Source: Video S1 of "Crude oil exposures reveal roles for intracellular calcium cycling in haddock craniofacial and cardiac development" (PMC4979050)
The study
The authors expose haddock (Melanogrammus aeglefinus) embryos or larvae from wild-caught broodstock to dispersed, weathered Heidrun crude oil, for short or prolonged periods, and examine heart function, heart and head form, and gene expression.

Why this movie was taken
It belongs to the transient embryonic exposure, given before a functional heart has developed. Two larvae are shown one after the other, both at 2 days post hatch (dph): first a control, then one from the high dose (600 µg oil/L) exposed for 24 h at 2-3 days post fertilization and then kept in clean seawater. This is video microscopy of live larvae immobilized in 3% methylcellulose at 8 °C, without a fluorescent marker; at this stage larvae were positioned ventrally for heart measurements. Printed labels give the treatment, and arrows mark the atrium and ventricle. No clock or scale bar is visible in the frames supplied; frame rate and scale are not stated.

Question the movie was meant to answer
How do the atrium and ventricle move in a control larva and in a larva briefly exposed to oil as an embryo?

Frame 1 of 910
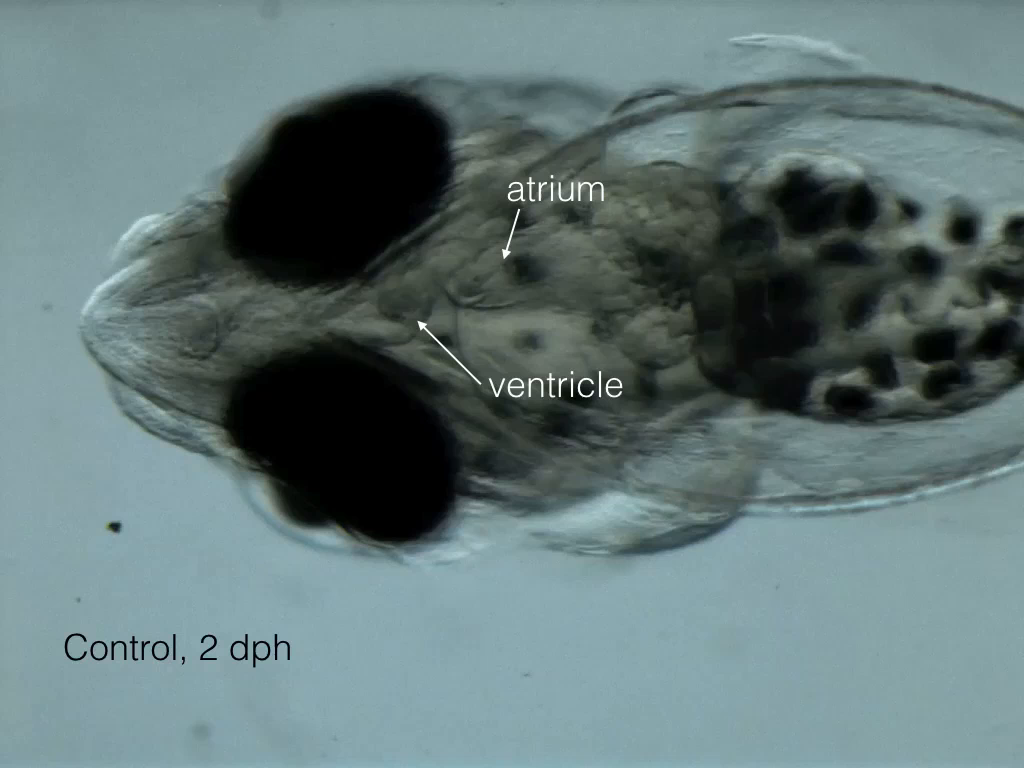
The heart of this control haddock larva is a two-chambered pump lying under the throat, just behind and between the eyes. Blood returning from the body normally fills the thin-walled atrium; the yolk sac sinus of haddock larvae carries no vessels (PMC5302885), so the yolk is not expected to send blood back through vessels of its own. Pacemaker cells at the venous inlet start each beat, the impulse pauses at the atrioventricular junction, and the thicker ventricle then contracts, driving blood forward through the outflow tract toward the gill arches. Each contraction depends on calcium entering and cycling within the cardiomyocytes, and each relaxation on potassium currents that repolarize them. In other fish, crude oil compounds disturb both processes directly. Here the oil was given before a functional heart existed and then removed, so the comparison asks whether an early disturbance leaves a lasting defect in the chambers or their beat.

In this unexposed larva the ventricle is a compact, rounded chamber toward the head, with the paler atrium behind it, so the heart has formed distinct chambers in series. They sit close against neighbouring tissue, without an obvious swollen, fluid-filled space around them. The eyes are densely pigmented, the snout tapers smoothly, and dark cells, probably melanophores, cover the abdomen. A single frame cannot establish the phase of the beat, its rate or its rhythm.

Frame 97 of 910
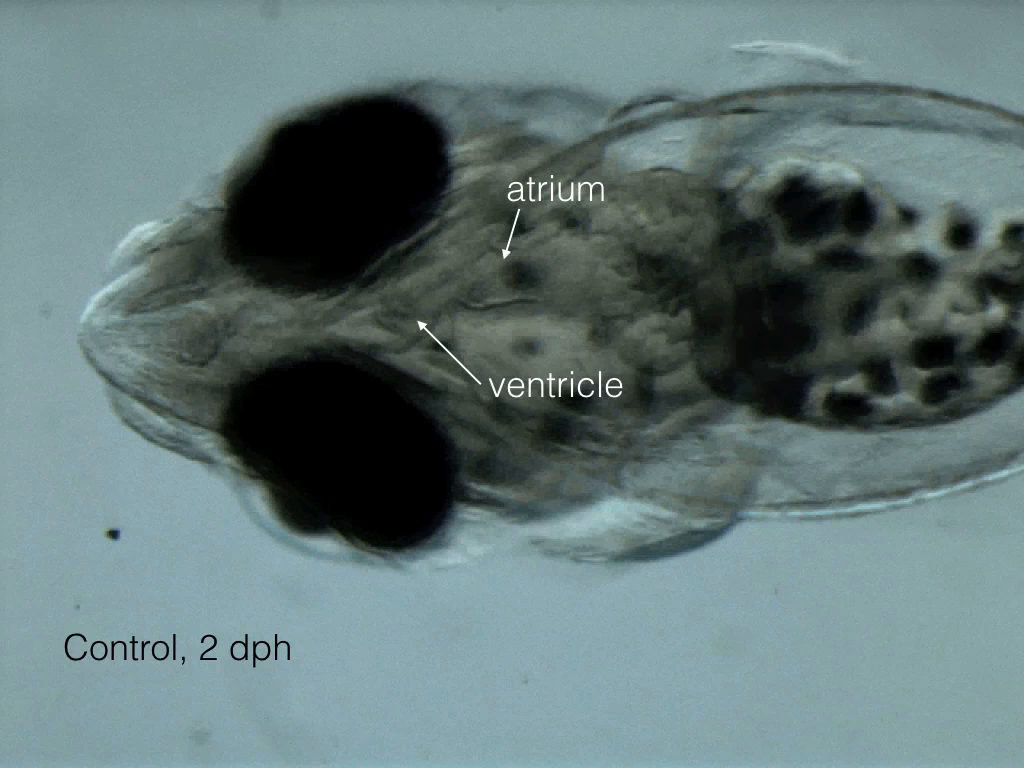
The control heart is beating regularly, and its ventricle ejects three times in this interval. From a full, rounded state it empties within about four frames near frames 27, 59 and 91, and widens again between, so one beat takes about 32 frames. Fast, repeated emptying and full recovery are contraction and relaxation, since slow shape change or the larva's steady drift could not produce them.

The atrium acts just before each ejection. While the ventricle fills, the atrium's near-midline border is short and hooked at its front end. In the last few frames before ejection, with the ventricle still full, the border lengthens and its rear part swings away from the midline, probably because the atrial wall there shortens and tops up the ventricle. As the ventricle empties, the front hook unfolds, and the rear part returns toward the midline as the atrium refills. This order probably reflects the conduction delay at the atrioventricular junction, with calcium release shortening the ventricular muscle and calcium reuptake letting it relax. The interval ends with the ventricle small. Without a stated frame rate, the spacing cannot be turned into beats per minute.

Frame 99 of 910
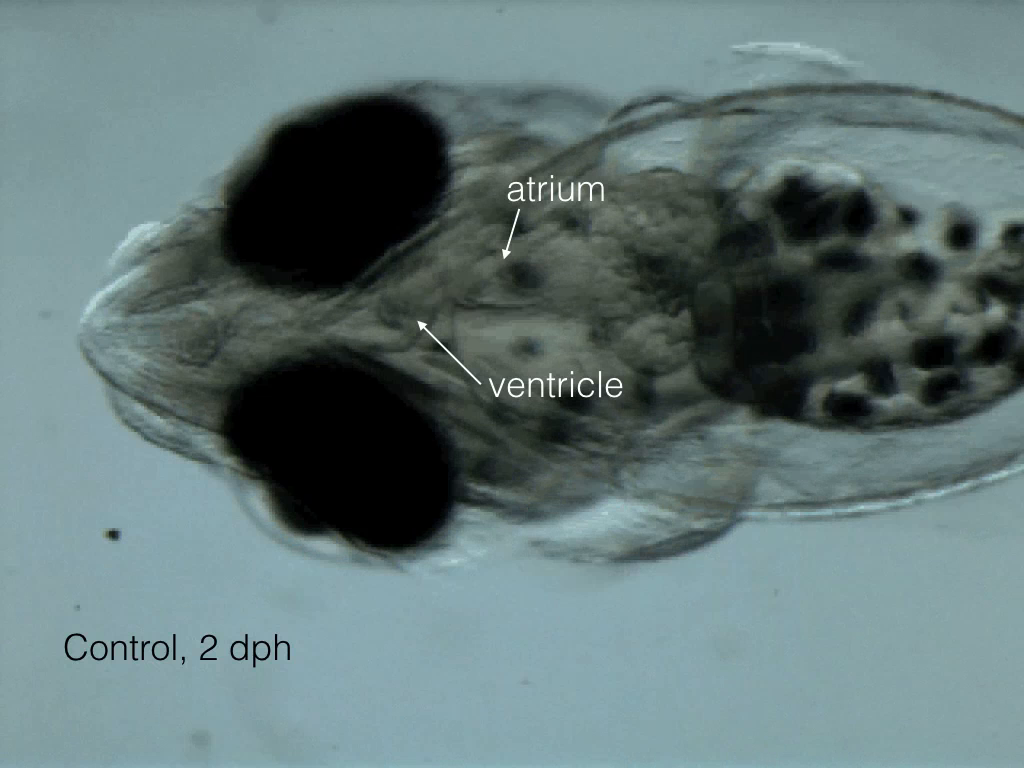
The control heart has probably moved only a small step within one beat, with the ventricle still near its emptied state while the atrium fills. The ventricle stays small and its wall is more clearly outlined, but the surrounding tissue is also sharper, so this alone does not show further contraction. The more telling change is in the atrium, whose near-midline border goes from gently wavy to almost straight as its rear part shifts slightly toward the midline. A slack, thin wall would straighten like this as returning blood stretches it, although a pull from the neighbouring ventricle could do the same.

This fits the opposed chamber movement described earlier. Ventricular muscle is probably ending its contraction, with calcium uptake into internal stores and export across the membrane about to let it relax, while the atrium collects the volume for its next stroke. Two frames cannot show whether the ventricle has begun to refill.

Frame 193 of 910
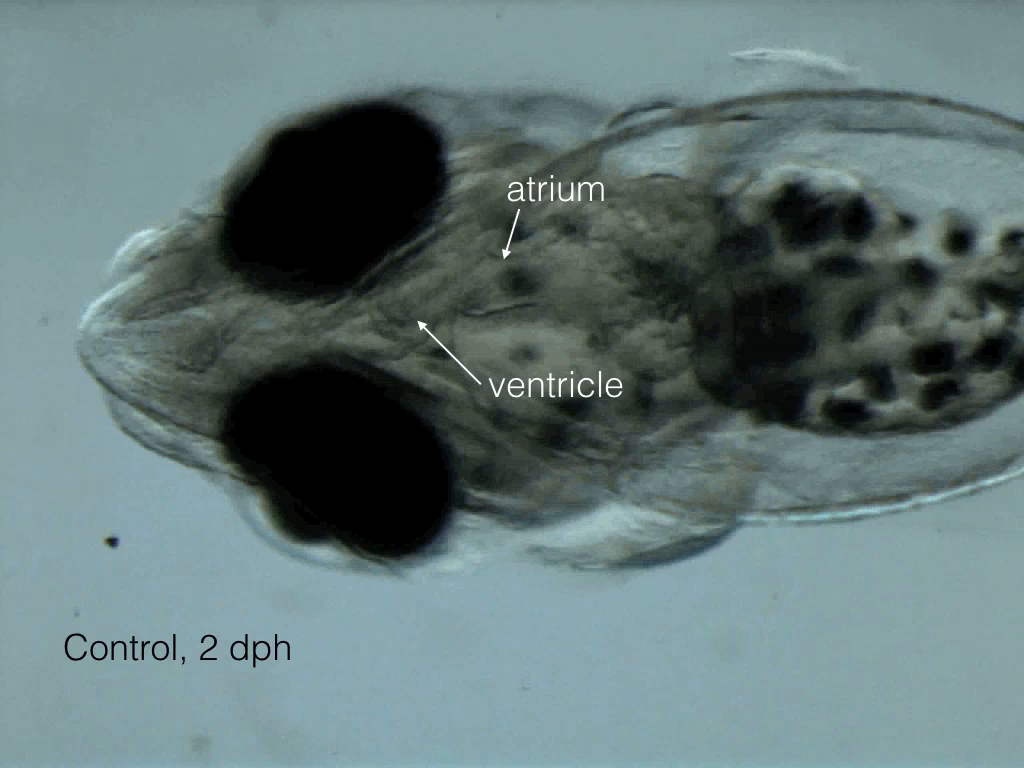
The control heart keeps its two chambers working in sequence, with the ventricle filling and emptying three times. It swells from its small state into a broad, rounded chamber and collapses again in each cycle. The atrium's near-midline border is drawn into a short hook during most of the filling, then lengthens with its rear part pulled away from the midline just before the ventricle empties, and unfolds as it does. Repetition of this order strengthens the case that atrial contraction finishes loading the ventricle, and that the atrium refills during ventricular ejection.

The ejections recur about every 32 frames with none missing, which suggests a steady pacemaker with each atrial impulse crossing to the ventricle. The ventricle's return to a similar full size suggests that its muscle relaxes adequately between beats, probably through reliable repolarization and calcium reuptake. At the end the ventricle is small again, but the atrial border is more oblique and wavy than at the start, probably a slightly different point in the cycle.

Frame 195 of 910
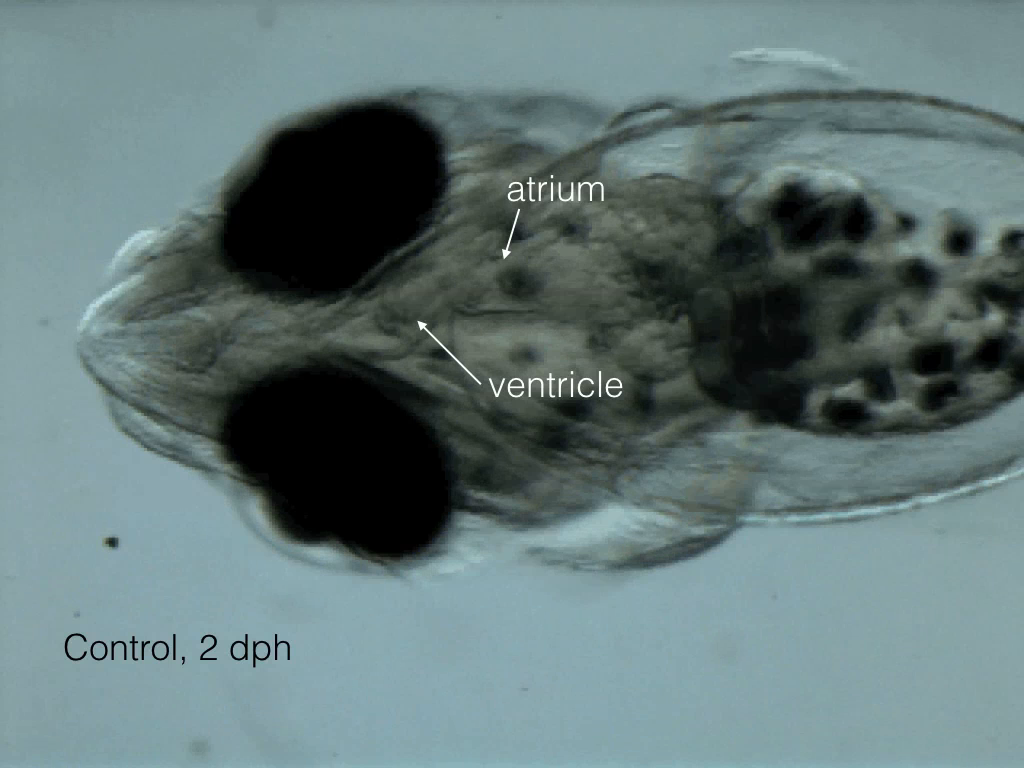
The control heart is probably late in ventricular ejection or just after it, with the atrium still taking in returning blood. The ventricle stays small, while the atrium's near-midline border goes from oblique and wavy to nearly straight as its rear part moves toward the midline. Stretch of the thin atrial wall by venous inflow would do this, helped perhaps by suction or pull from the emptied ventricle beside it. The ventricle's outline is a little clearer, but so is the neighbouring tissue, so that alone does not show more contraction or the start of refilling.

The same small step occurred when the ventricle was last examined this closely near its emptied state, and the atrial border now ends in much the same shape. That repeat supports the idea that the earlier wavy border was just a slightly different point in the cycle, and suggests that atrial filling follows a reproducible course from beat to beat. Two matching snippets still cannot give a rate.

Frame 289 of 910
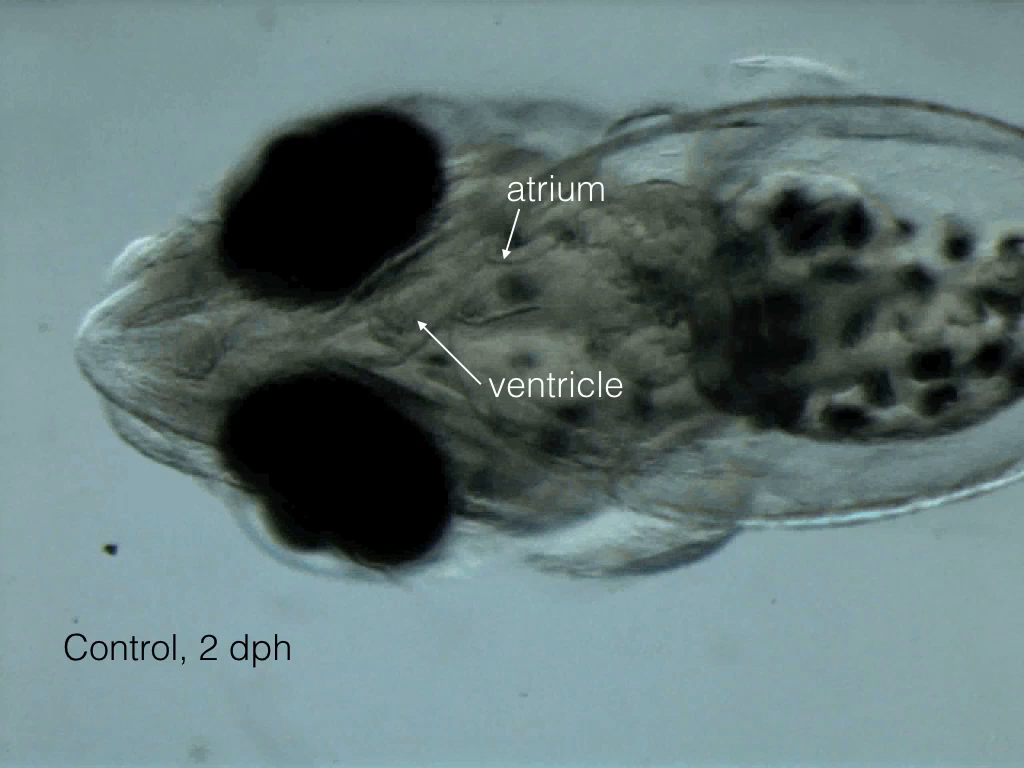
The control heart goes on pumping with its chambers in sequence. The ventricle fills three more times and empties after each, reaching a similar broad, rounded state every time. The atrium's near-midline border is short, with its front end drawn in, through most of each filling. It then lengthens and turns oblique while the ventricle is still full, and stays oblique as the ventricle empties. That is what an atrium topping up the ventricle and then refilling should do.

The interval ends with a small ventricle and an oblique, wavy atrial border, much as at frame 193, before that border straightened. The two chambers have come back to nearly the same phase after three beats of about 32 frames each, which supports a steady pacemaker and dependable atrioventricular conduction, with no dropped or extra beats. The repeated full refilling also shows no sign of progressive failure to relax, so calcium removal and repolarization are probably keeping pace with the beat. This is the baseline for judging the oil-exposed larva.

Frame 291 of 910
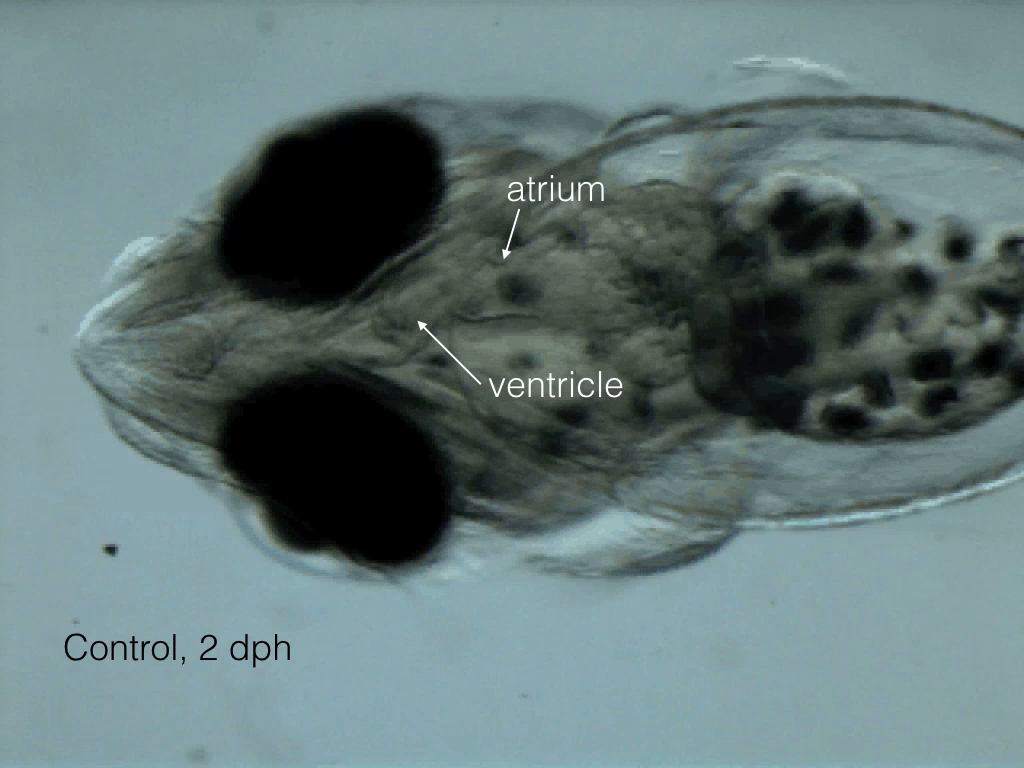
The control heart is again probably at the end of ventricular ejection, or just past it, with the atrium still filling. The ventricle stays small, while the atrium's near-midline border goes from oblique and wavy to almost straight as its rear end moves toward the midline. Returning blood stretching the thin, relaxed atrial wall would explain this, though the emptied ventricle may also be pulling on it. The sharper ventricular outline comes with sharper surrounding tissue, so it is not evidence of further contraction.

This is the third time the atrium has taken this small step beside an emptied ventricle. Its recurrence supports the view that the wavy border is a passing phase of atrial filling rather than a change in the chamber's shape, and that the timing between the two chambers is reproducible. The ventricle has not visibly begun to refill, so this step says nothing new about how fast its muscle relaxes.

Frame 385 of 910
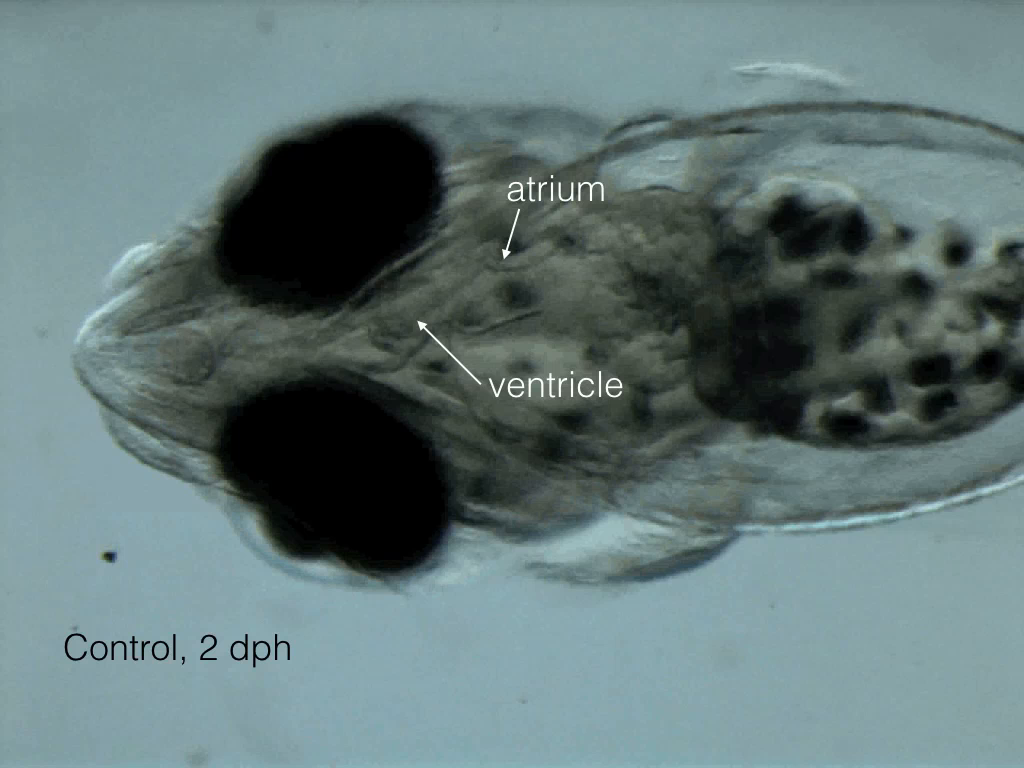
The control heart keeps up its beat at an unchanged pace. The ventricle widens into its rounded, filled state three more times and empties after each, again about 32 frames apart. The atrium's near-midline border is hooked at its front end during filling. It becomes longer and more oblique just before the ventricle empties, as its rear part is pulled away from the midline. Atrial topping-up of the ventricle, followed by atrial refilling during ejection, still accounts for this order, and the ventricle's similar filled size each time gives no sign of failing relaxation.

The head itself does not act: the larva only drifts slowly and evenly, and the rounded outline under the snout is present throughout, so there is no sign of a jaw movement. Pacing and atrioventricular conduction thus continue undisturbed. The small ventricle and oblique, wavy atrial border at the end suggest nearly the same phase as at the start, three beats later.

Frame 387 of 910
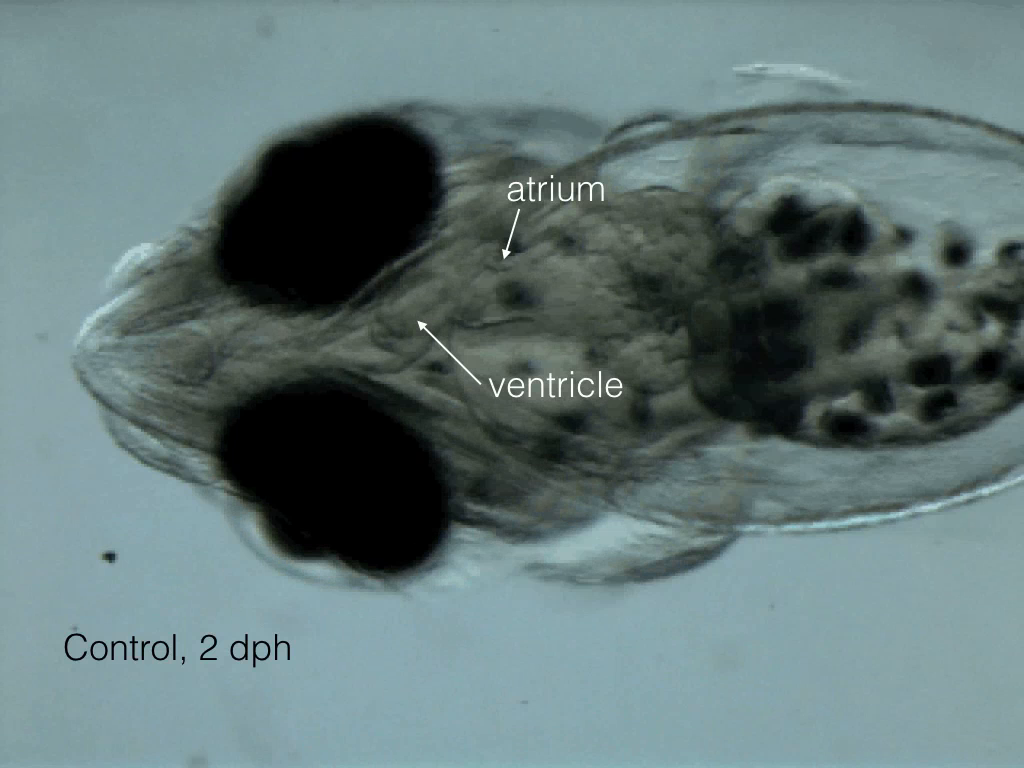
The control heart is again probably late in ventricular ejection or just past it, with the atrium still filling. The ventricle stays small beside the atrium, whose near-midline border goes from oblique and wavy to flatter as its rear end moves toward the midline. Venous inflow taking up slack in the thin, relaxed wall remains the likeliest cause, with pull from the emptied ventricle as the alternative.

This is the fourth time the same step has appeared beside an emptied ventricle. Its unchanged form suggests that the timing between the chambers has held from beat to beat, though so short a step adds nothing about ventricular relaxation or rate.

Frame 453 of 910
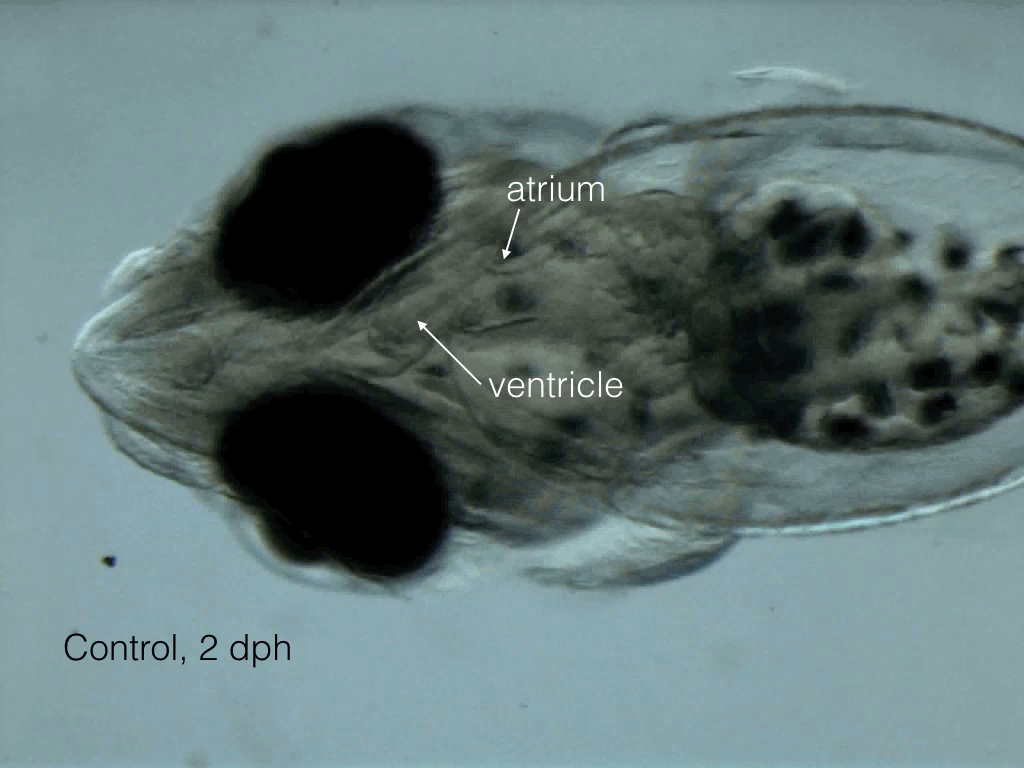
The control heart completes two more atrial-to-ventricular pumping cycles, and this time the order within a beat is clear. From its emptied state the ventricle first widens partway, while the atrium's near-midline border curls at its front end. The ventricle then becomes full and rounded beside a short, hooked border. In the last few frames before ejection (near frames 413 and 445) the border lengthens and its rear part swings away from the midline while the ventricle is still full, and only then does the ventricle become small. The same order occurs in both cycles. Most filling is therefore under way while the ventricle relaxes, and atrial shortening late in filling probably adds the final volume.

The ventricle passes from full to emptied in a few frames but takes about a dozen to refill. That fits near-synchronous activation of its muscle followed by slower relaxation as calcium is removed. The two beats are spaced as earlier ones were, about 32 frames apart, supporting steady pacing and atrioventricular conduction, but without a time scale no rate in minutes follows.

